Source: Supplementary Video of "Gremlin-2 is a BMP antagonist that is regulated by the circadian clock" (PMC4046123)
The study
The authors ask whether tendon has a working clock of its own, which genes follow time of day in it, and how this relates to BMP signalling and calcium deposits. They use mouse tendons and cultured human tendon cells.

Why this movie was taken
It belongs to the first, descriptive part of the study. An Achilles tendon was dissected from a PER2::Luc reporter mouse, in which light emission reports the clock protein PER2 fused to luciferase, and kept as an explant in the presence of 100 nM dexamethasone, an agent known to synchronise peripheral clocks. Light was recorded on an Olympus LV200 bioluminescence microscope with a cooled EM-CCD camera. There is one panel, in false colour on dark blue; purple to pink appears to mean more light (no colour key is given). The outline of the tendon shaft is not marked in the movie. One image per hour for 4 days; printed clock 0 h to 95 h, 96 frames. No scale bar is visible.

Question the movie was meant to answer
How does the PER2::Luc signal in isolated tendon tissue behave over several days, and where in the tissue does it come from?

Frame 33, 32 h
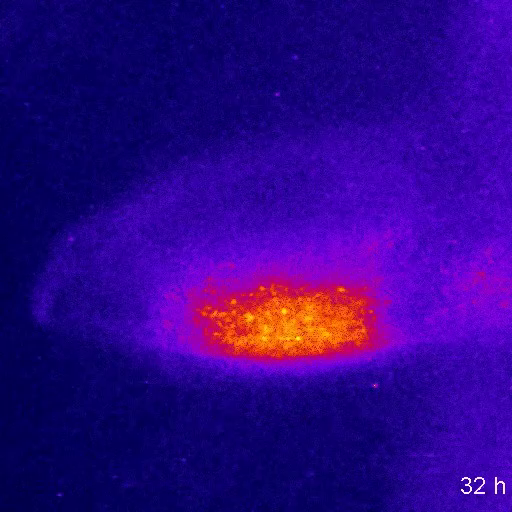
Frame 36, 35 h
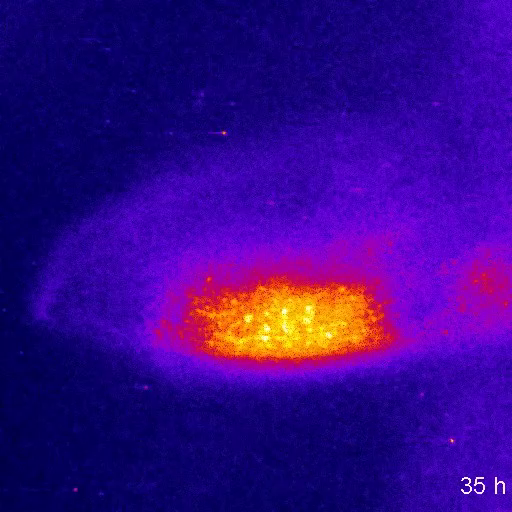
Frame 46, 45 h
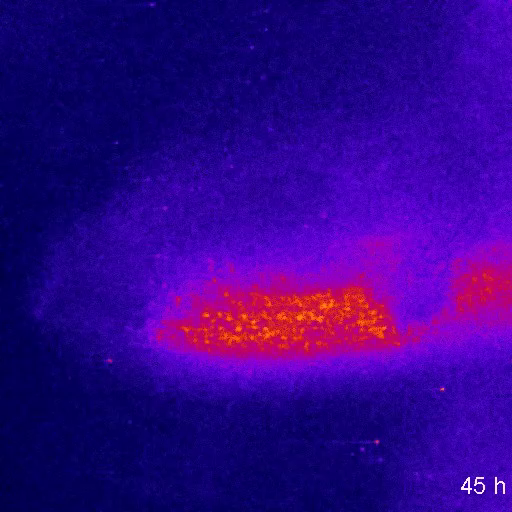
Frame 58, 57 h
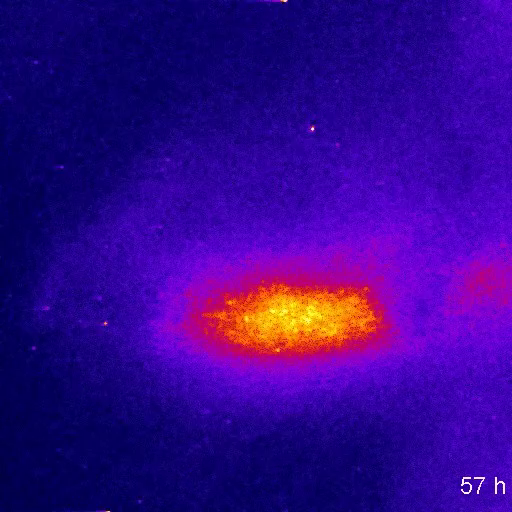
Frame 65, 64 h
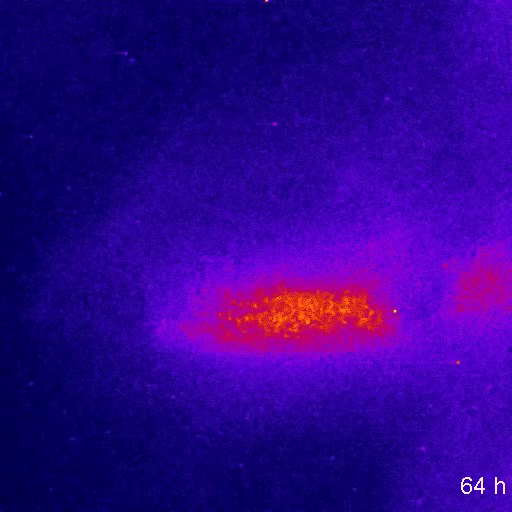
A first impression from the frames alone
A repeatable phase order runs outward from the centre of the core. Seen: the centre crests near 37, 57 and 78 h, the ends of the core about 1 to 3 h later, and the stretch beyond the gap near 41, 61 and 83 h. The stretch brightens while the centre dims in each of these cycles, so a shared change in substrate or detector cannot make the order. The lag stays about 4 to 5 h, so the regions run at similar pace with a phase offset. Inference: it could reflect cell type along the tendon, local matrix stiffness, oxygen, unequal resetting or weak coupling. It might be a true travelling wave or only a fixed set of offsets.

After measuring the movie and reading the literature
Tendon's bright middle keeps earlier clock time
In one cultured mouse Achilles tendon the brightest middle region reached its daily light peak first in each of three successive cycles, with areas on either side peaking about 2–3 hours later and a patch further along about 4–5 hours later.

This is one explant in one movie; no second explant, cut or drug test exists, so neither generality nor cause can be tested.

What is seen holds up. With the false colours converted back to intensity, the middle of the bright core crests at 37.0, 57.2 and 77.4 h, both core ends later, and the stretch beyond the gap at 41.1, 61.5 and 82.8 h. In all three crests and all three troughs, 25 of 25 blocks of the stretch are later than the latest of 24 centre blocks. Lag maps agree between extremes, r=0.76-0.89. In each cycle the centre dims while the stretch brightens over a flat background.

Common artefacts do worse. Trend or damping would move crests and troughs in opposite directions. Scatter would dilute lags, and fine texture without diffuse light keeps stretch after centre in six of six. Local substrate depletion is the most serious rival, because lag tracks brightness; a simulation approaches the lag only with nearly all substrate gone, and the lag does not shrink as light falls.

Several results narrow the first reader's wording. The full ladder, ends before stretch, weakens in texture and at the last two troughs (23 and 15 of 25 blocks). 'Outward' fails to the left, where lag falls again toward the rim, though scatter may explain the rim. A two-domain step blurred by scatter looks graded, so a wave is not shown. Lag is 2.8 h at the first trough and 4-5 h after.

The first cycle looks different: unsaturated areas crest within about an hour. But the centre is saturated, half-fall times already spread by 2.4 h, and the first crest may include direct responses to medium and drug. A common start that then fans out is plausible, not shown. Cycles of 20-21 h are also shorter than the paper's 23.7 h, and longer lag did not go with longer cycles.

Inference: regions of this explant hold different clock phases, by regional resetting, cell type, local conditions or coupling. The paper reports whole-tissue rhythms; its stills stop at 24 h and its supplement adds only a video title. Choroid plexus explants already show centre-leading phase. What remains new is the tendon example, not found in my searches.

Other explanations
1. Shared luciferin, temperature or detector change: regions move oppositely over a flat background. About 2%. Shown against.
2. Trend or unequal damping: simulated shifts reach at most 1.6 h and have opposite signs for crests and troughs; observed lags share a sign. About 3%. Shown against.
3. Local luciferin depletion advancing the bright centre: FOR, lag tracks brightness and a simulation can advance the phase by up to 3.7 h. AGAINST, only with about 95% of substrate gone and slow resupply; and the lag does not shrink as centre light falls from 198 to 84. About 5-8%.
4. Scattered light: dilutes lags rather than creating them, but can turn steps into gradients and can explain the left rim. About 2% as creator; likely contributor to map shape.
5. Drift or focus: edge softens, apparent shift up to about 10 px or more late, partly from pattern change. Slow drift cannot recur in 3 of 3 cycles; 12 px ROI shifts move centre and stretch by under 1 h, but the right end by up to about 2.7 h, so that region's exact lag is soft. About 3%.
6. Saturation: restricts cycle 1 only.
7. Stretch or ends are another tissue or layer: Figure 1A places core and stretch inside the drawn shaft; no histology. Compatible with the main reading, untested.

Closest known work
Nearest, opened: PMC5852131, choroid plexus explants. Same: the central region leads in clock phase, patterned for 3-4 days in a non-neuronal explant. Differs: Bmal1-ELuc map, coupling tested by cuts and gap-junction block, edge-effect model; authors say regional gradients could also produce it. Left as new here: a centre-first order in tendon with PER2::Luc, in one explant.
PMC3911982 (opened), hepatocyte cultures: phases appear synchronised after a medium change, then weak local coupling. Same: initial alignment. Differs: isolated cells, no centre-first map.
PMC4961434 (opened), heart ventricle explants: clustered phases in random ROIs; no spatial order in passages read.
PMC5446006 (opened), intervertebral disc: both regions rhythmic; no phase difference stated in passages read.
PMC12789736 (opened), Achilles clock: no regional phase in passages read.
PMC5749732 (opened): single-cell phases under temperature cycles; no tissue map in passages read.
PMC3162606 (search summary only): SCN phase waves.

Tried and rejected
Damped-cosine fits gave 21.1 h (centre) and 24.0 h (stretch) with large residuals; direct intervals of 20.2 and 20.8 h do not support that gap. Log-detrending kept centre-first but moved cycle-4 crests by 3-6 h in all regions, so absolute times there are model-dependent. Unrestricted map correlation was only 0.19-0.70; restricting to core and stretch and dropping outliers gave 0.76-0.89. Cycle-1 timing did not predict the later map (r 0.18). Amplitude-period 'twist' test: interval versus lag rho -0.04 to -0.42, i.e. no longer cycles where lag is greater; this gives the coupling-plus-twist idea no support. Left rim dropped as counterexample because scattered core light fits it.

